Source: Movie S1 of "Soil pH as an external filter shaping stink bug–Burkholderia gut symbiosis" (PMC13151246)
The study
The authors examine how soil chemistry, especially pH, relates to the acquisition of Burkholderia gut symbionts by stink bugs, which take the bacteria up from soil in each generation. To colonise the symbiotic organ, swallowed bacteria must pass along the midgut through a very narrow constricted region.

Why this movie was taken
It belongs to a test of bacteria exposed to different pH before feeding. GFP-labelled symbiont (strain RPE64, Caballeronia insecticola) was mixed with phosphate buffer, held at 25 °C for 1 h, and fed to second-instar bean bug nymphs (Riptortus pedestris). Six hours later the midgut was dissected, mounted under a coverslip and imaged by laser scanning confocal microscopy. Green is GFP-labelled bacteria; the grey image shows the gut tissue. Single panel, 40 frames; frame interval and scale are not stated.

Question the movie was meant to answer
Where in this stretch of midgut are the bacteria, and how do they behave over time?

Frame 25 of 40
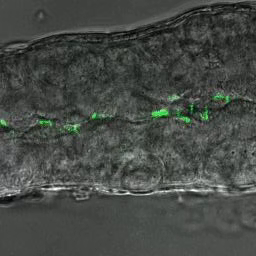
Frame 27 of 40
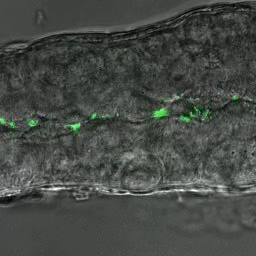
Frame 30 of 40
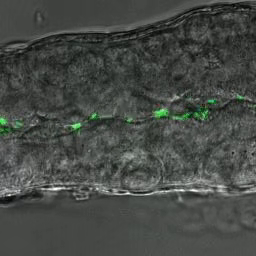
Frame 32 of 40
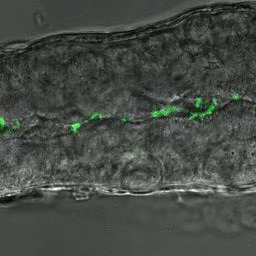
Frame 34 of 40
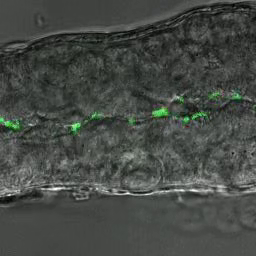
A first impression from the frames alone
A dense bacterial group repeatedly sends extensions into one arm or the other and pulls back, keeping a compact core. Seen: the group joins the lower-arm patch by a tail (frame 24) and is a block again at frame 25. It streaks toward and over the dark body (31-32) and is a block at 33. It reaches the lower arm (35-36), rounds up (37), sends a wedge toward the upper arm (38) and reaches the lower arm again (40). The bright core persists throughout. Known: crowded swimming bacteria in confinement can show collective flows and reversals. Inference: this may be crowd-scale sampling of a branched space, in which most cells stay with the group while some explore. Independent swimmers would be expected to disperse unless something retains them, such as wall shape, an attractant, mucus or cell-cell cohesion. The number of cycles is too small to call this a rhythm.

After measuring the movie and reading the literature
Bacterial patch at gut fork changes outline
In one movie, a bright bacterial patch beside a fork in a bug's gut channel changes outline and keeps most of its signal for 18 frames, but its two arms do not take turns and single cells cannot be followed, so a crowd probing the branches is not shown.

Two tests the idea needs could not be run: following single cells, and imaging in depth. A third came out against it: the two arms do not take turns, their signals rising together instead (+0.57).

Stink-bug symbionts must swim through a very narrow stretch of midgut to reach their organ. The first reader saw a dense group at a fork in that channel send out and withdraw arms, and wondered whether a crowd was sampling the branches.

What is seen, in one patch of one movie, is a changing outline. Tissue is almost still, and the patch reaches rightward past x=172 in 9 of 18 frames. Its centre stays lit through frames 23-40. This is only a window: the same spot is nearly empty at frame 11 (240 units against 8,764 at the start).

Pulling back is partly supported. In 2 of 3 named events with a later frame, the core brightens as the neighbouring extension fades; the third fails at 5 of 6 boundaries. Yet over all fading steps this is no more common than with shifted times (best p=0.12), and in all 3 events signal also leaves the neighbourhood. I first reported that the tail's signal did not return; that depended on where I drew the boundary, and I withdraw it. Two more results lean toward the first reader: edge exchange at one boundary (r=-0.64, shift p=0.06), which a fixed blob does not show (+0.41), and one of three joining tests.

Cell number is unknown. If the gut tube is as wide as those in Fig. 5E, the patch is a few micrometres across and may hold only a few to ten cells in plane, but depth is not seen.

The sister movie shows mostly still bright bacteria in the M3 chamber and none in the channel. It shows that the motion is not a display effect but cannot test this behaviour.

The source paper reports only movement in M4B and stills with green patches. The nearest paper opened already describes single cells of this symbiont moving back and forth in this passage, and another finds the species generally dispersed in adjoining regions. Individual movement through a pocket that holds up part of the signal is therefore my best explanation, about 60%. The cause of the hold-up, whether wall shape, mucus, attractant or cohesion, is untested. What remains new is small: one patch persisting at a fork for 18 frames while its outline changes.

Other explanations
1. Geometric or mucus trap with local exchange: for, fixed lit pixels and edge exchange in 2 of 3 events; against a strict trap, the emptying at f9-16. Overlaps with the best explanation; as the whole account about 20%. Mechanism untested.
2. Cohesive group or collective flow sampling both arms: for, persistence in 23-40, 2 of 3 returns, one joining test; against, arms do not alternate (+0.57), drops with core gain not above shift null (best p=0.12), and C. insecticola reported as generally dispersed in M3 and M4 (M4B not the same site). About 10%.
3. Host peristalsis or fluid slosh: against, drift is at most 0.5 px and the blob at x72-79 keeps its shape (lag-1 r=0.95 vs 0.77 for the core). About 5%. Bead control not available.
4. Scan or compression artefact: blocks and line scanning roughen outlines; the fixed blob has signal CV 0.18, no less than the core's 0.17, so summed core brightness changes alone are not beyond noise. Shape changes are: nearly static cells in MOESM3 give r=0.97. About 5% as main cause.

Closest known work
Nearest: PMC12820085 (opened, passages): GFP C. insecticola in the dissected CR-M4B of R. pedestris 2-4 h after feeding; repeated back-and-forth movements with net progress, 15 single-cell displacements overlaid. Same organism, site and to-and-fro motion; left as new here only that one patch at a fork keeps signal for 18 frames while its outline changes, unexplained.
PMC13689054 (opened, passages): cheA-dependent accumulation near the CR; C. insecticola generally dispersed in M3 and M4. Stills; not this behaviour.
PMC7251207 (opened, passages): V. fischeri through duct, antechamber and bottleneck; analogous path, not extension and retraction.
PMC7112236 (opened, passages): zebrafish gut Vibrio, dense motile masses and swimming cells; different host.
PMC11929451 (abstract only): vortex reversals in confined dense suspensions.
PMC4238818 was not available.

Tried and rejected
Arm anticorrelation: positive instead. The same kind of measure gives core vs upper -0.73 over f2-40, where emptying is visible, but shift p=0.11, so its power is limited. My first claim that tail signal does not return used a cut at x=172 (+388 core gain at 32-33); at cuts 164-170 the gain is 888-1,620, so I withdrew it. The apparent return at 38-39 is also cut-dependent and is not relied on. dCore/dExtension -0.64, p=0.005 was a post hoc ROI; 18 ROI choices gave best shift p=0.06. Joining null: 1 of 3 cuts positive. Rigid wobble: left and right edges uncorrelated, 0.13. My 'isolated streak' lengths were mostly one object over several frames; wider measurement in a check. MOESM3 blob size not used for scale because magnification probably differs; my simple linking there jumped between cells for the faint ones, so stationarity rests on the bright ones and on r=0.97.

